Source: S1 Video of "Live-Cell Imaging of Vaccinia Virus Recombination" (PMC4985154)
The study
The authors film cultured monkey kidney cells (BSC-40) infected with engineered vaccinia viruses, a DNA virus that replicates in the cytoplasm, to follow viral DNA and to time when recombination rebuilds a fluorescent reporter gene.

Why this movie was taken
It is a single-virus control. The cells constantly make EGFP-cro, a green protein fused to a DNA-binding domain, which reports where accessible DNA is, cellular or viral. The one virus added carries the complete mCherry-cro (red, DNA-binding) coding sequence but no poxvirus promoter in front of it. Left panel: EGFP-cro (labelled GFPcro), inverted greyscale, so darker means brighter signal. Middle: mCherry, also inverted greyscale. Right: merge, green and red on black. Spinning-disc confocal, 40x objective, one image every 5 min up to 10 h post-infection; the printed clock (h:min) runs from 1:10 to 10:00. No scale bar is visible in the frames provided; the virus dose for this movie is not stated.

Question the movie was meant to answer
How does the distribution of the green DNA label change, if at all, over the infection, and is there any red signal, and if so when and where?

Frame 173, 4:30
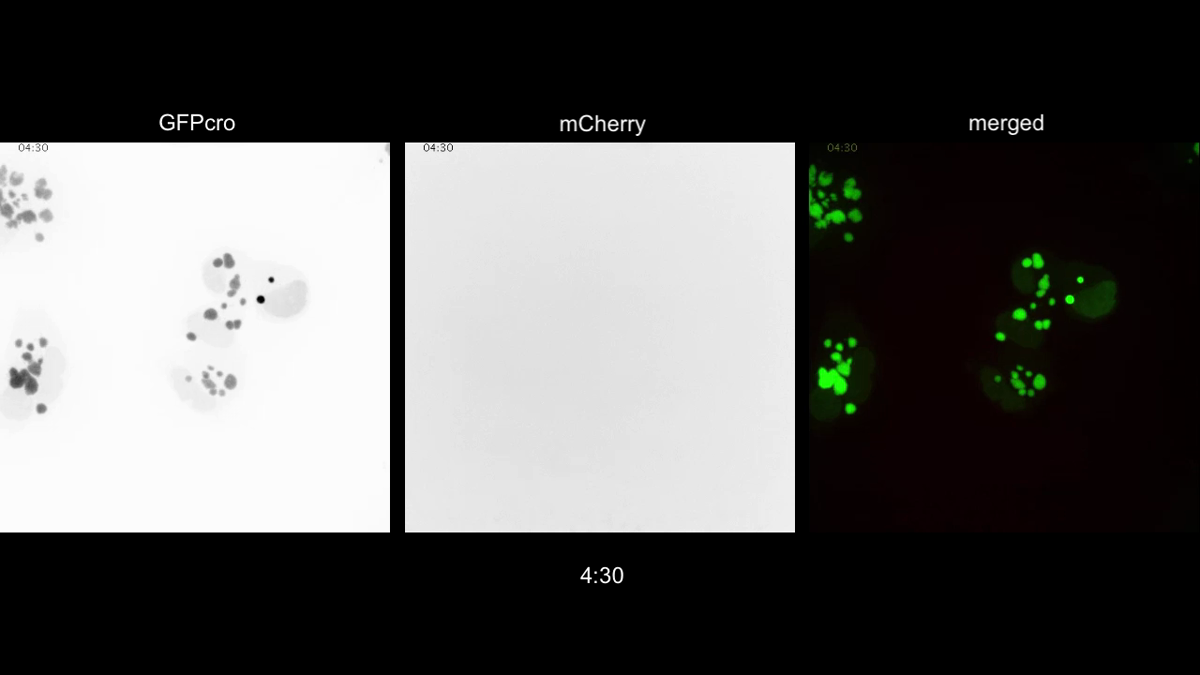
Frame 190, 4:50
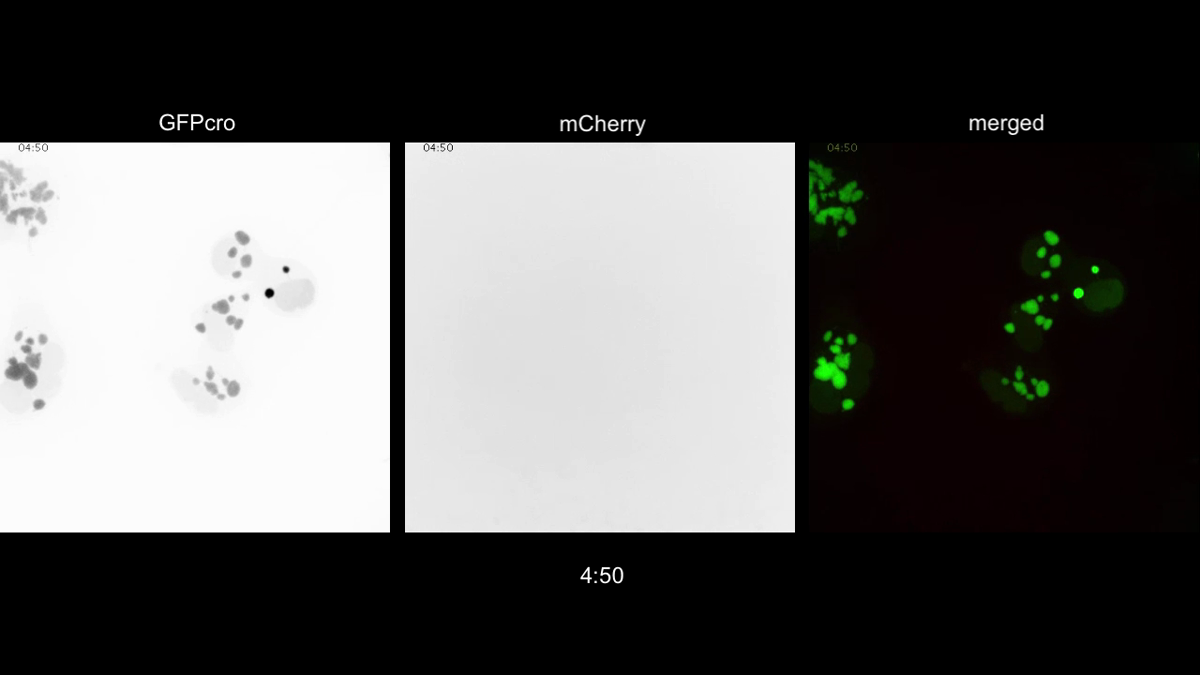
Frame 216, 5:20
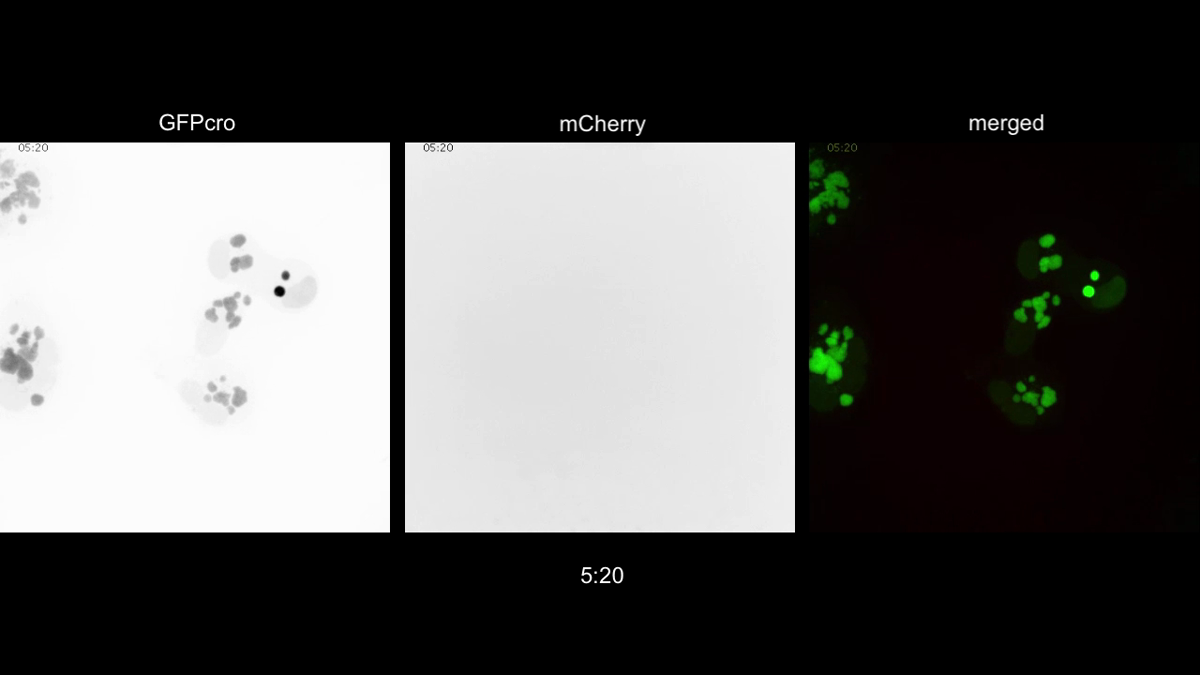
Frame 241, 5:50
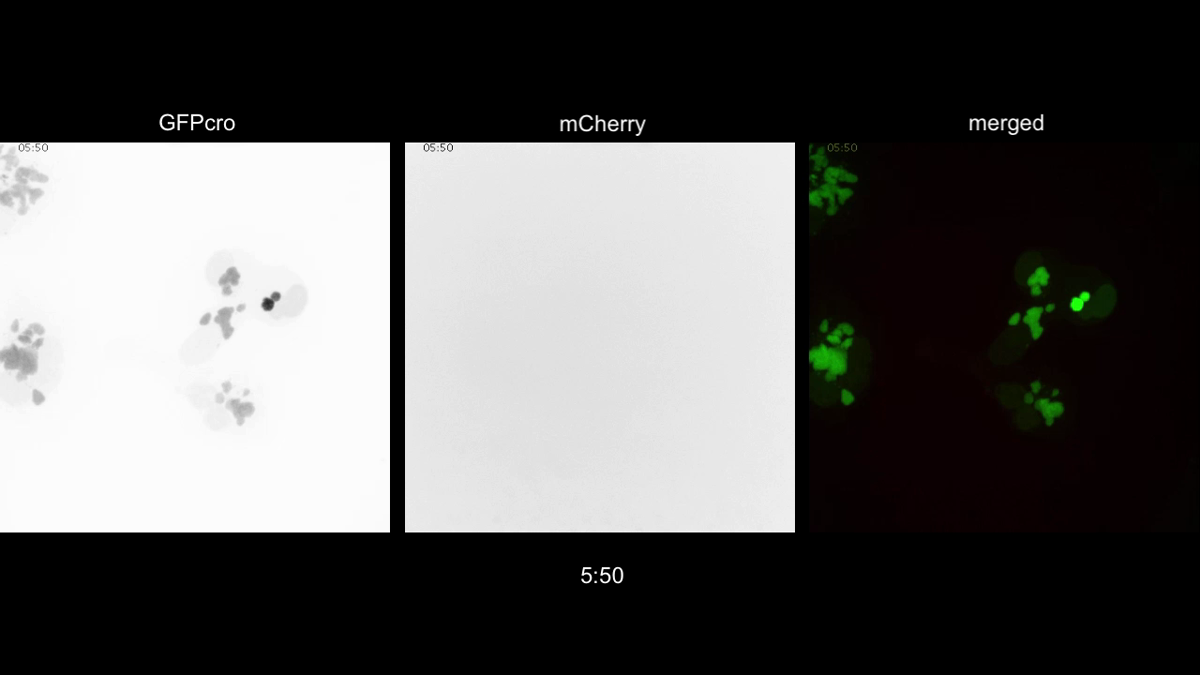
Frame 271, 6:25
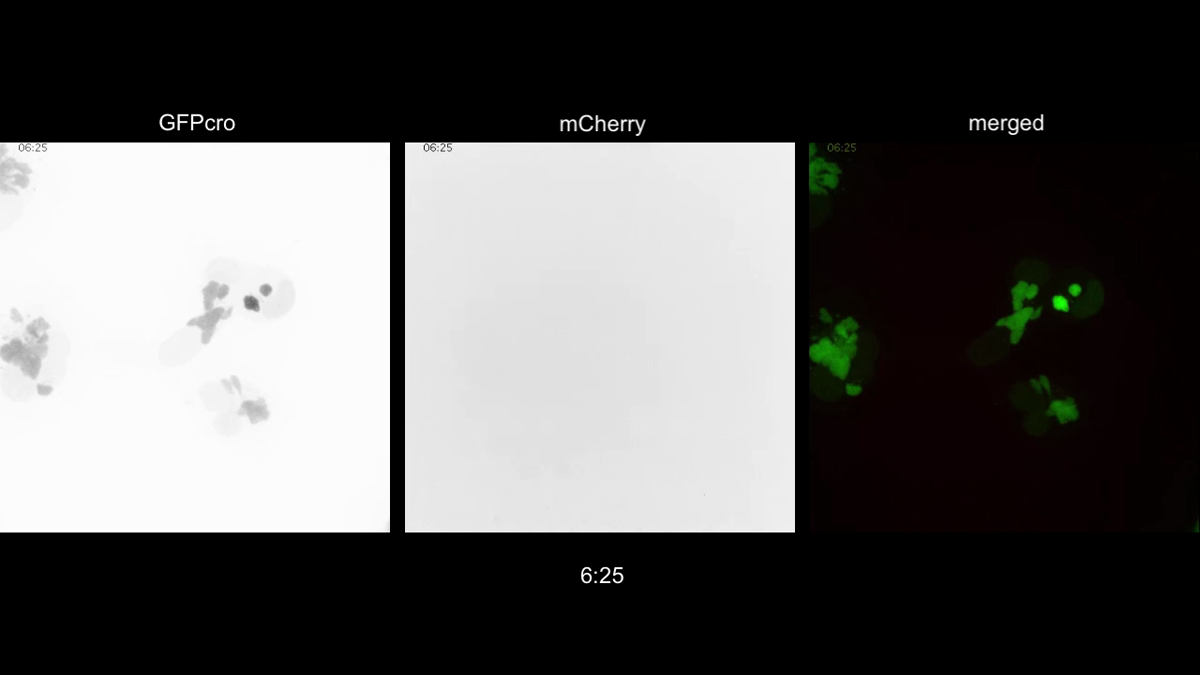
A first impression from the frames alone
Factories change from round bodies that can fuse and round up to angular bodies that join without rounding, following each cell's own infection age. In the uppermost cell a small site joins the largest factory by 4:30, is pear-shaped at 4:35-4:40 and is round by 4:45-4:50. From about 5:35 to 7:05, joined bodies in the elongated and uppermost cells stay branched, forked or tailed for many intervals. The scattered-factory cell turns angular by 4:25-4:50, whereas the late-starting fourth cell keeps round sites until about 6:00-6:10, when its main site turns angular. In both cells this is roughly 2.5-3 h after their own first visible puncta. Persistence of round sites next to already angular neighbours argues for an age-linked change in material state, perhaps from soft to gel-like or membrane-divided. Membrane assembly at this stage is established; the material interpretation is inference.

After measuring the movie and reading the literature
Vaccinia factories turn ragged at cell-specific times
The DNA-filled factories that vaccinia virus builds in a cell start out round and become ragged or lobed about three to four and a half hours after they are first detected in that cell, and in a small count joined factories rounded up only while young, though why is untested.

What these films cannot show comes first: no membrane, stiffness, assembly or cytoskeleton test exists in them, contact cannot be separated from fusion, and a clean comparison of old but still round factories with young ones of equal size is almost absent.

Vaccinia copies its DNA in cytoplasmic factories, lit here by a green DNA-binding protein. Their change from round to ragged is real. In S1 three early cells lose round outlines for good at 5:00-5:15, while a late cell beside them remains nearly round past 6:00. In S1, S3 and S5, 10 of 12 cells scored cross the same threshold; the two exceptions started late. The change is visible in 5 of 5 other movies, weakly in S6. It survives restriction to unsaturated and to size-matched objects. S5 argues against a common clock: cells starting at 3:30 and 4:20 turn ragged in that order, and one starting at 6:40 is still round at 10:00. The delay is loose, 165-280 min, does not follow onset within S3, and my onsets run up to 45 min late.

Several parts of the first reading fail. The example fusion stayed lobed for nearly an hour, then probably lost a piece, and was not round by 4:50. The fourth cell's change is slight.

Do factories stop rounding after they join? Of 32 contacts followed in five movies, 7 of 12 rounded within 30 min at age up to 2 h, 2 of 8 at 2-3 h and 0 of 12 later. Age outweighs size in a small fit. But five of the twelve youngest did not round, none of six in S4 and S5 did, size-matched pairs gave 2 of 5 young against 1 of 8 old, and only three old contacts began with round parents. A looser earlier measure showed no fall in roundness before 4 h. Loss of rounding is therefore suggestive, not established.

Joining is not needed for raggedness: one clean case, the left cell of S5, roughens while its sites are separate. I1-mCherry was visible about 100 min earlier in both S5 cells that changed. The cause is inferred. The source's Fig 1B shows holes in a factory of this same virus at 8 h, and Fig 11 shows ER inside a large late factory. The later paper from this laboratory already states that factories become irregular as cavities form, and suggests viscous viroplasm. That explanation needs no gel.

The finding is mainly a known maturation, now timed in individual cells. What remains new is that timing and a small, confounded count of rounding by age.

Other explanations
1. Cavities, ER partition and virion assembly, no change in stiffness. For: holes in Fig 1B, ER in 8 h factory in Fig 11, published description, raggedness without joining. Against: membranes not imaged live. 0.6; this is the preferred mechanism.
2. Liquid-to-gel ageing. For: 0 of 12 old contacts rounded. Against: hardening alone would not roughen an unmerged site; no FRAP. 0.15.
3. Size. For: age and log area correlate 0.69; size-matched contacts 2/5 versus 1/8. Against: size-matched single-object shapes still change; the fit favours age. 0.25 as the account of lost rounding, 0.1 for raggedness.
4. Old parents are already ragged, so contact cannot yield a round body. For: only 3 old contacts had round parents. Against: none available. 0.5 as the account of lost rounding; compatible with rival 1.
5. Crowding, cell rounding, cytoskeletal pulling. For: crossings in crowded cells coincide with joining. Against: S5 left changes while its sites are separate. 0.15.
6. Saturation, dimming, focus. For: young sites saturate. Against: unsaturated shapes agree; unsaturated contacts 7/16 versus 1/13 (at the more lenient cutoff 230); round and ragged cells share a frame. 0.03.
7. Clock time or phototoxicity. Against: late cells in S1, S3, S5. 0.05.

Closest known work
PMC6964908 (opened, passages), nearest: same laboratory, 2020. Factories compact early, enlarge and 'gradually adopt a more irregular appearance as cavities form' (citing earlier work); dense or viscous viroplasm and cytoplasmic material hinder mixing after collision. Same: the shape change and both mechanisms. Left as new: per-cell timing of the change and a count of rounding after contact by age.
PMC4985154 (opened; source): blur, coalescence, break-up, ER boundaries; no shape kinetics seen.
PMC12633886 (opened, passages): H5-eGFP puncta recover from bleaching within 15 s at 4 h; purified H5 with DNA and lysate becomes solid-like. Same: liquid early state. Differs: passages seen do not test late irregular factories.
PMC8561643 (not opened; abstract listing): rotavirus early condensates dissolve reversibly; analogy only.

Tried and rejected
First segmentation took in the header and found nothing; redone. Rows before first puncta are nuclear outlines. Automatic onset failed for four S2 cells and gave a false 2:10 for S1's fourth cell; these are outside the fit. S2 and S4 onsets, and the pooled and upper-left S1 cells, are assumed in checks. Rejected: uniform 2.5-3 h lag; the 4:30 event as fast rounding. My first report said a check covered five movies; it covered four (S1, S2, S3, S5). S4 was added, and S1's fourth cell removed from the pool, in a check. 36 of the 68 low-ratio contacts could not be followed for 15 min and are excluded.

